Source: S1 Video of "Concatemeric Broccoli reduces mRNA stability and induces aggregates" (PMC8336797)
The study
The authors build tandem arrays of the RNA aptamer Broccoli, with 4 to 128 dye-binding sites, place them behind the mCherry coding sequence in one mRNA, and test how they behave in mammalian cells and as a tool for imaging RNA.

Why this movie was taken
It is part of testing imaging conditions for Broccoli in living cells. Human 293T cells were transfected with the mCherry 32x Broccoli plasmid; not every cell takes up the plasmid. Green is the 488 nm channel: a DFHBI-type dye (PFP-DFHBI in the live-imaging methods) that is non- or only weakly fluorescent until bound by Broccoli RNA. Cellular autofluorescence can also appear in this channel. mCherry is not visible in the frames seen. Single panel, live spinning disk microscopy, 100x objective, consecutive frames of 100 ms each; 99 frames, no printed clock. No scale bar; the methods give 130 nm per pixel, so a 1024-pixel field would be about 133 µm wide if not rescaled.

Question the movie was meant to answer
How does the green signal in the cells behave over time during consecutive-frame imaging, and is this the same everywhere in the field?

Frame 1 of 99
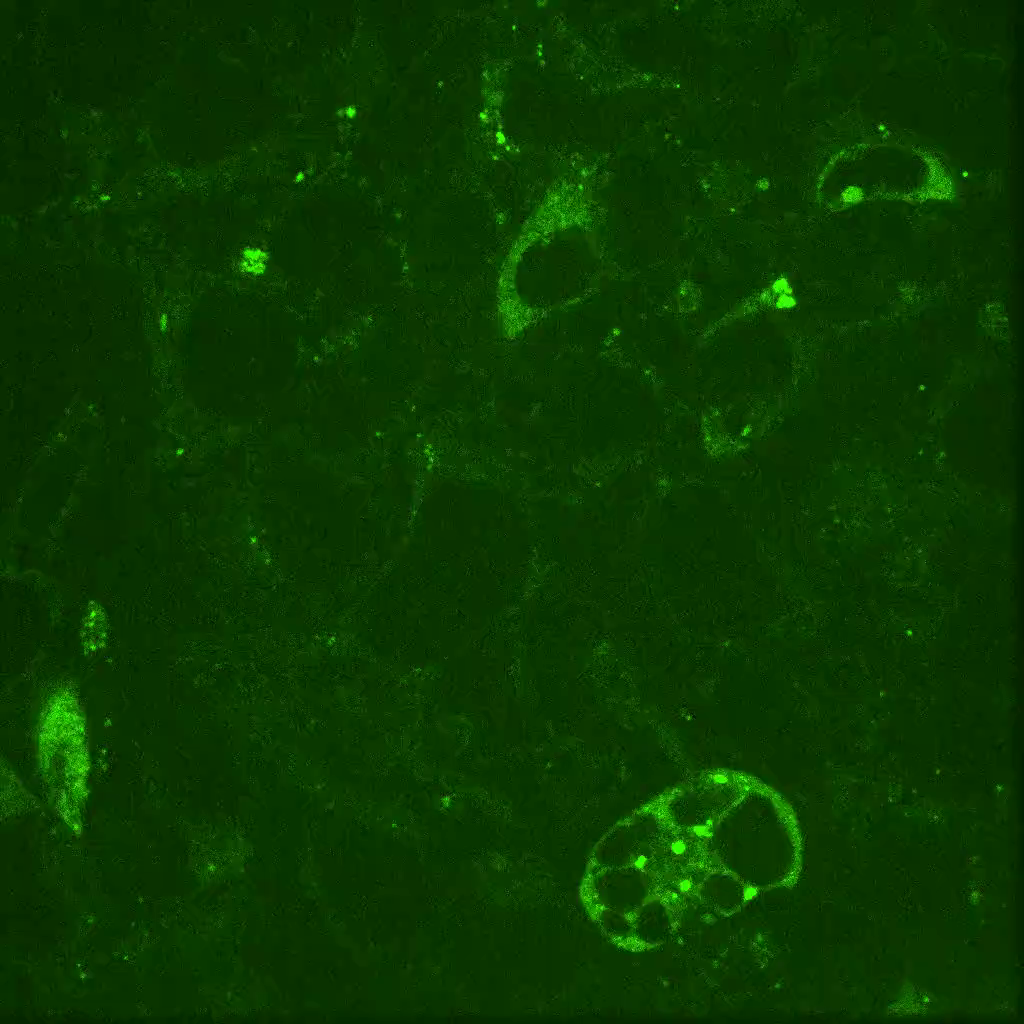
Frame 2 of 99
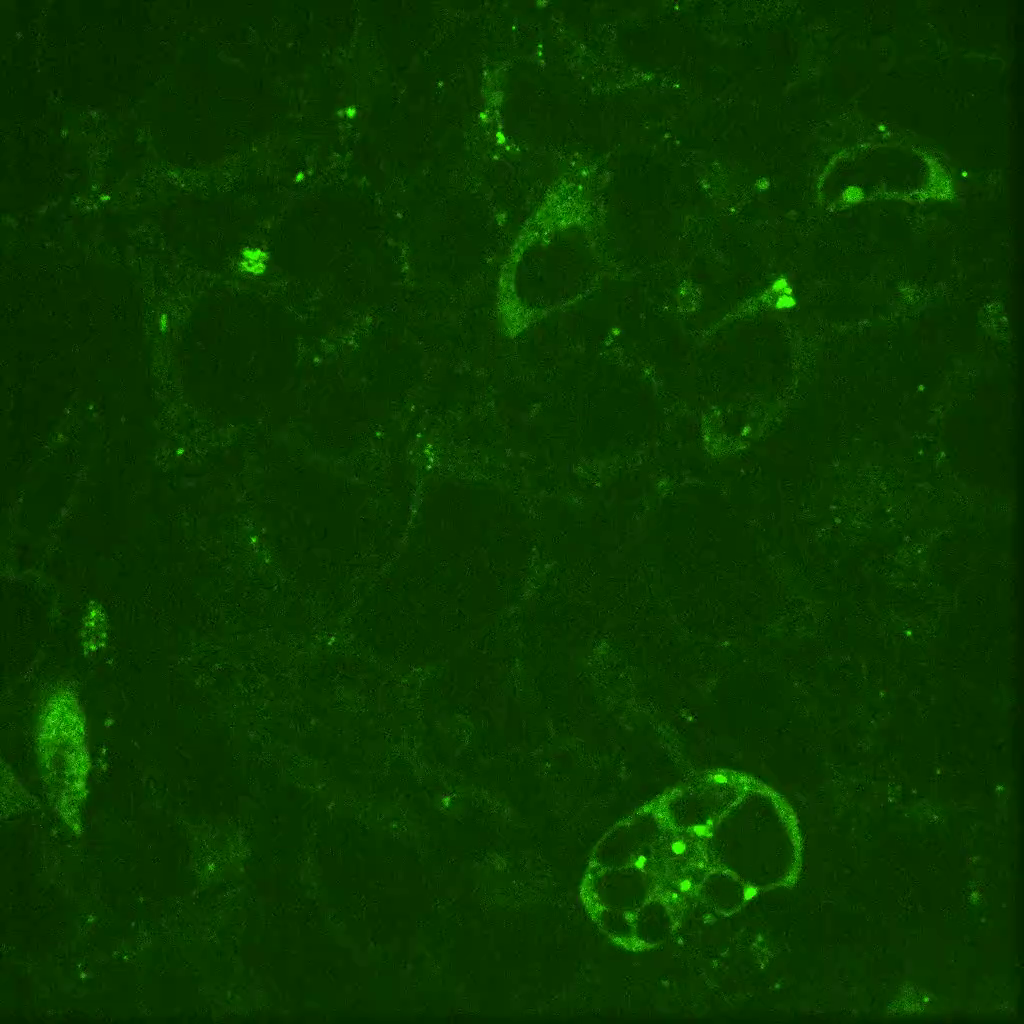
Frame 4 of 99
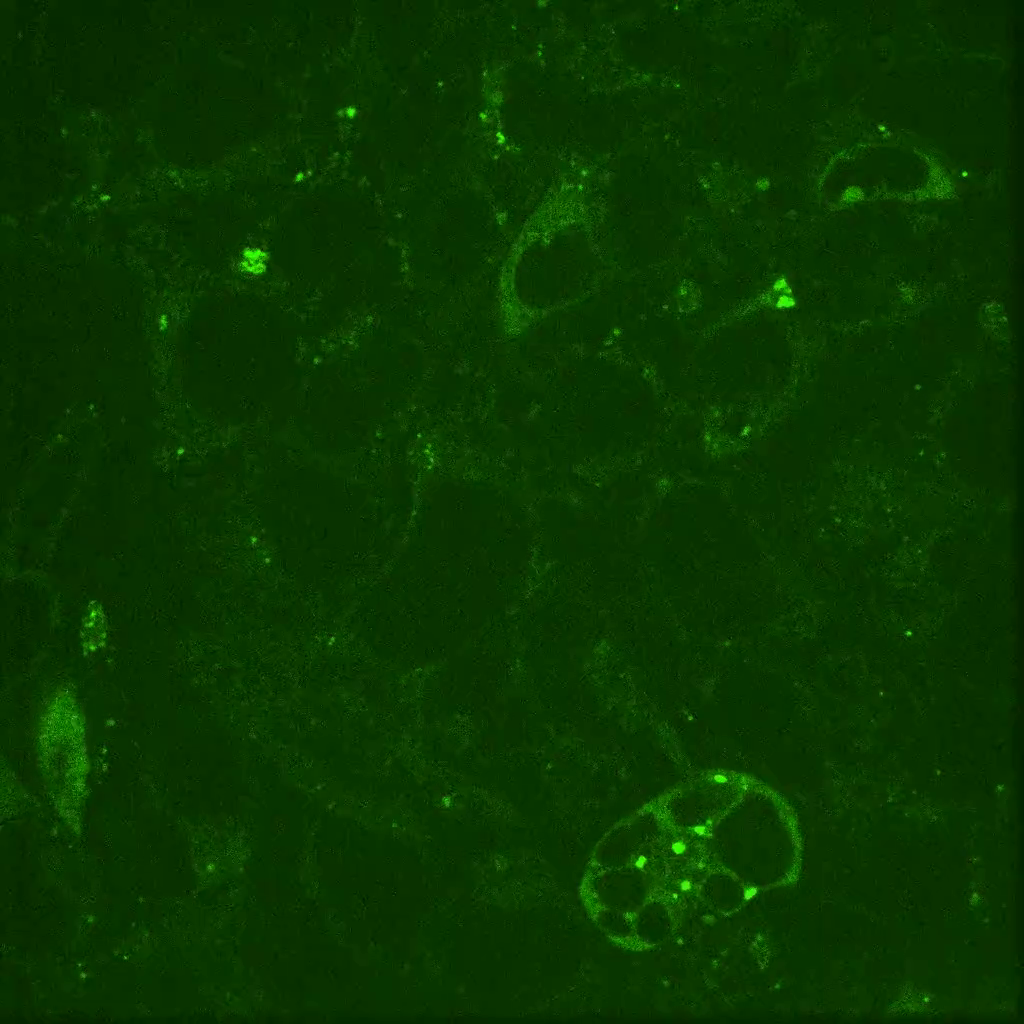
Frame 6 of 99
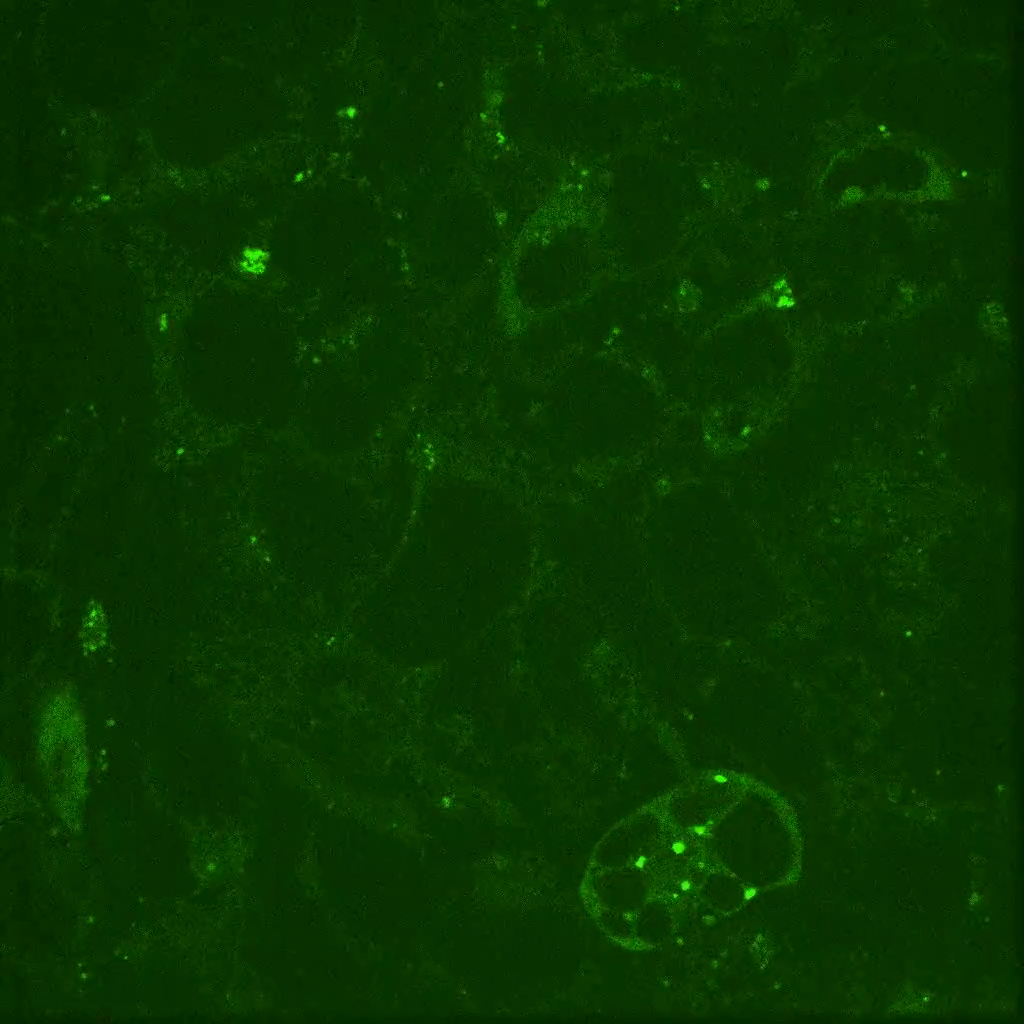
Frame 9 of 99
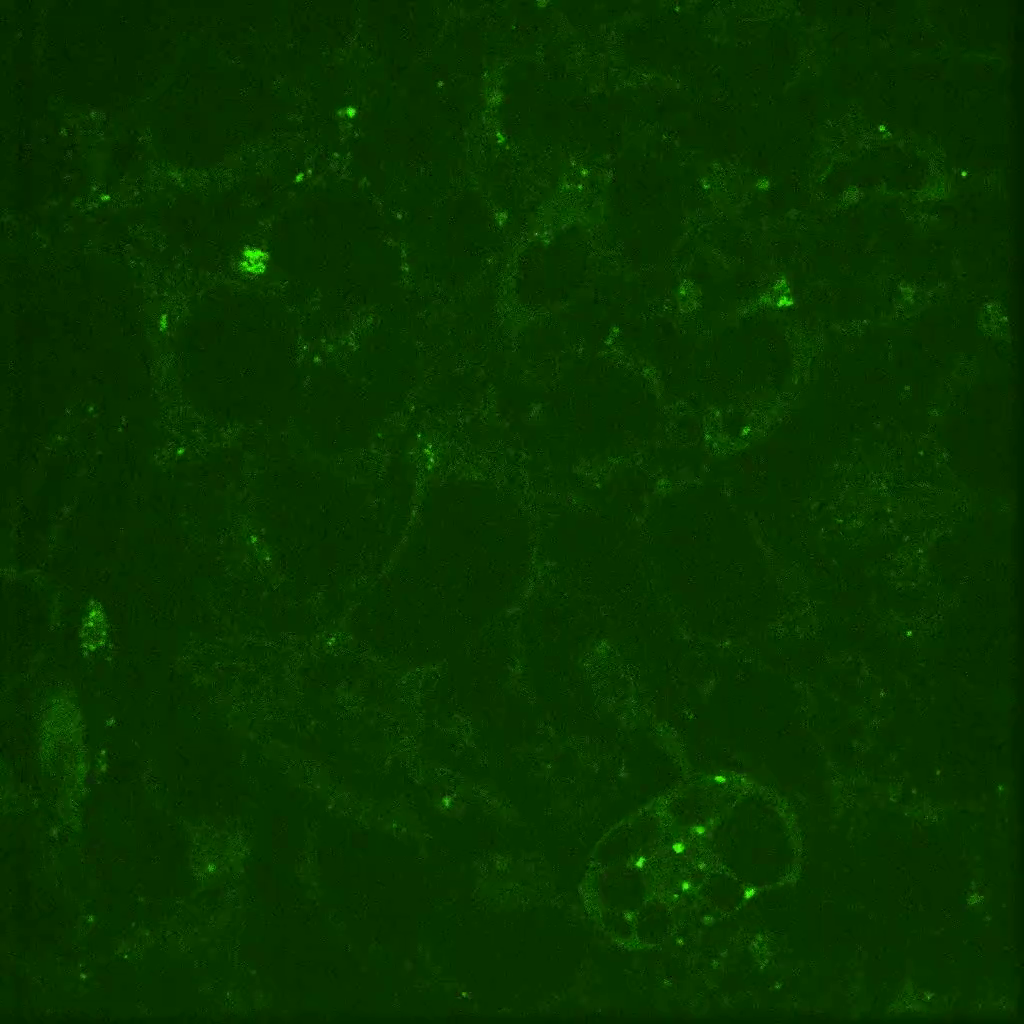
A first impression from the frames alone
Fading rate separates two classes of signal, and the late movie shows mainly the light-stable one. Diffuse cytoplasm is nearly gone by about 1.5 s, while the largest cluster loses only about a third over 9.8 s and stays grainy and in place. The surviving puncta also lie in cells that were never bright. They could easily be mistaken for RNA foci in a late frame, yet rapid loss is the better mark of probable Broccoli signal. A per-pixel decay map could serve as a built-in control for autofluorescence.

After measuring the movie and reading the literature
Fast-fading green likely marks the tagged RNA
Under continuous light some green structures fade in about a second and return after a rest, as dye on the tagged RNA should, while others fade slowly and rarely regain much, a difference the authors already used to find their cells.

The identity of either signal cannot be tested here: there is no FISH, mCherry, lysosome dye or untransfected movie. What can be tested is whether green structures fade differently and whether those that fade fast also come back.

Dye on Broccoli RNA is expected to be lost under light and replaced from solution. Cells' own fluorescent granules need not behave that way. In S1 the field is steady and retention at 1.5 s is bimodal. Fast unsaturated pixels fall with a time constant near 0.5 s to 14% at 1.5 s; slow ones keep 80%, and 47% at the end. The largest cluster keeps about 62% with its grain in place, though partly saturated. Of 125 objects 26 are fast, 83 slow and 16 between. About 1% of 151 late-frame spots are of the fast type.

Two parts of the first description need narrowing. Fast is not the same as diffuse: bodies in the vacuolated cell and a ring of puncta in S3 also fade fast. And slow puncta are not confined to dark cells. My first mask, which found 0 of 107 slow spots in fast cells, was circular; independent masks place 10 to 39 of 107 inside, partly because slow clusters enter those masks.

S2 films the same cells every 5 s. If it followed S1, as the geometry suggests, 23 of 26 fast objects at least doubled after the rest, against 5 of 83 slow. After 99 exposures each, 20 of 26 fast objects were over 1.2 times brighter with spaced than continuous light, against 13 of 83 slow; 49 slow objects were dimmer. Scaled to each movie's own start, large slow objects also gained modestly, 0.69 against 0.54. The contrast is therefore strong but graded. In the second field, 28 spots round one cell kept a median 11% at 1.5 s, 53 elsewhere 86%, and the ring persisted in S4.

Dye exchange on Broccoli is the best reading of the fast class. Autofluorescence is the likeliest, but inferred, reading of the slow class; aggregates that hold dye remain possible.

The Methods already say that expressing cells were recognised by rapid bleaching because Broccoli was hard to tell from autofluorescence, followed by a 30 s pause for recovery. Pulsed recovery was described for Spinach arrays in bacteria, and separation by bleaching kinetics is established. What is left is quantification and a caution about late frames.

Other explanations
1. Some or many slow puncta are Broccoli aggregates that shield or retain dye (about 15%). For: the paper reports aggregates at 16x and above; 33 of 83 slow objects regain some light; slow spots can lie in or beside bright cells. Against: only 5 of 83 double, 49 of 83 are lower after equal spaced exposure, and the S3 ring shows puncta that fade fast and persist when spaced.
2. Fast signal is reversible photophysics of free dye or cell flavins, not Broccoli (about 10%). For: no untransfected dye movie; the brightest S1 cell is vacuolated and may be sick. Against: few cells show it; mCherry-only cells in Fig 2B lack bright cytoplasm and foci, though not tested for fading.
3. Saturation or display scaling makes the classes (under 5%): it delays the brightest bodies, but unsaturated pixels still separate.
4. Drift, focus or uneven light (under 3%): no drift, and fast and slow spots sit within one cell outline.
5. S2 was filmed before S1 (about 20%): the recovery counts would then fail, the survival of fast cells under spaced light would not.

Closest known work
Nearest: PMC8336797 (the source, passages opened), same use of rapid bleaching to tell Broccoli cells from autofluorescence. Left over: rates, per-object recovery counts, and the numbers on late puncta.
PMC4661537 (passages opened): Spinach arrays in E. coli; DFHBI lost within about 100 ms of strong light, pulsed light lets it rebind, autofluorescence bleached beforehand. Same principle; bacteria, other aptamer.
PMC9373304 (passages opened): bleaching kinetics separate probes from autofluorescence in images; other dyes and samples.
PMC7090087 (passages opened): separates Broccoli from autofluorescence by spectrum, not fading.
PMC6271172 (search abstract only): pixel-wise bleach-rate fitting with autofluorescence present.

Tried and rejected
Drift, repeated frames and global bleaching. Saturation as the source of the classes. Fast equals diffuse: rejected, some puncta are fast. The claim that no slow spot lies in a bright cell: withdrawn, since its mask was circular and independent masks put 10 to 39 of 107 inside. The claim that spacing rescues only the fast class: narrowed, since 13 of 83 slow objects also exceed the continuous level. Strict masks across movies are weak because granules move, so a movement-tolerant measure was used. S4 timing was not used, because of near-identical frames.

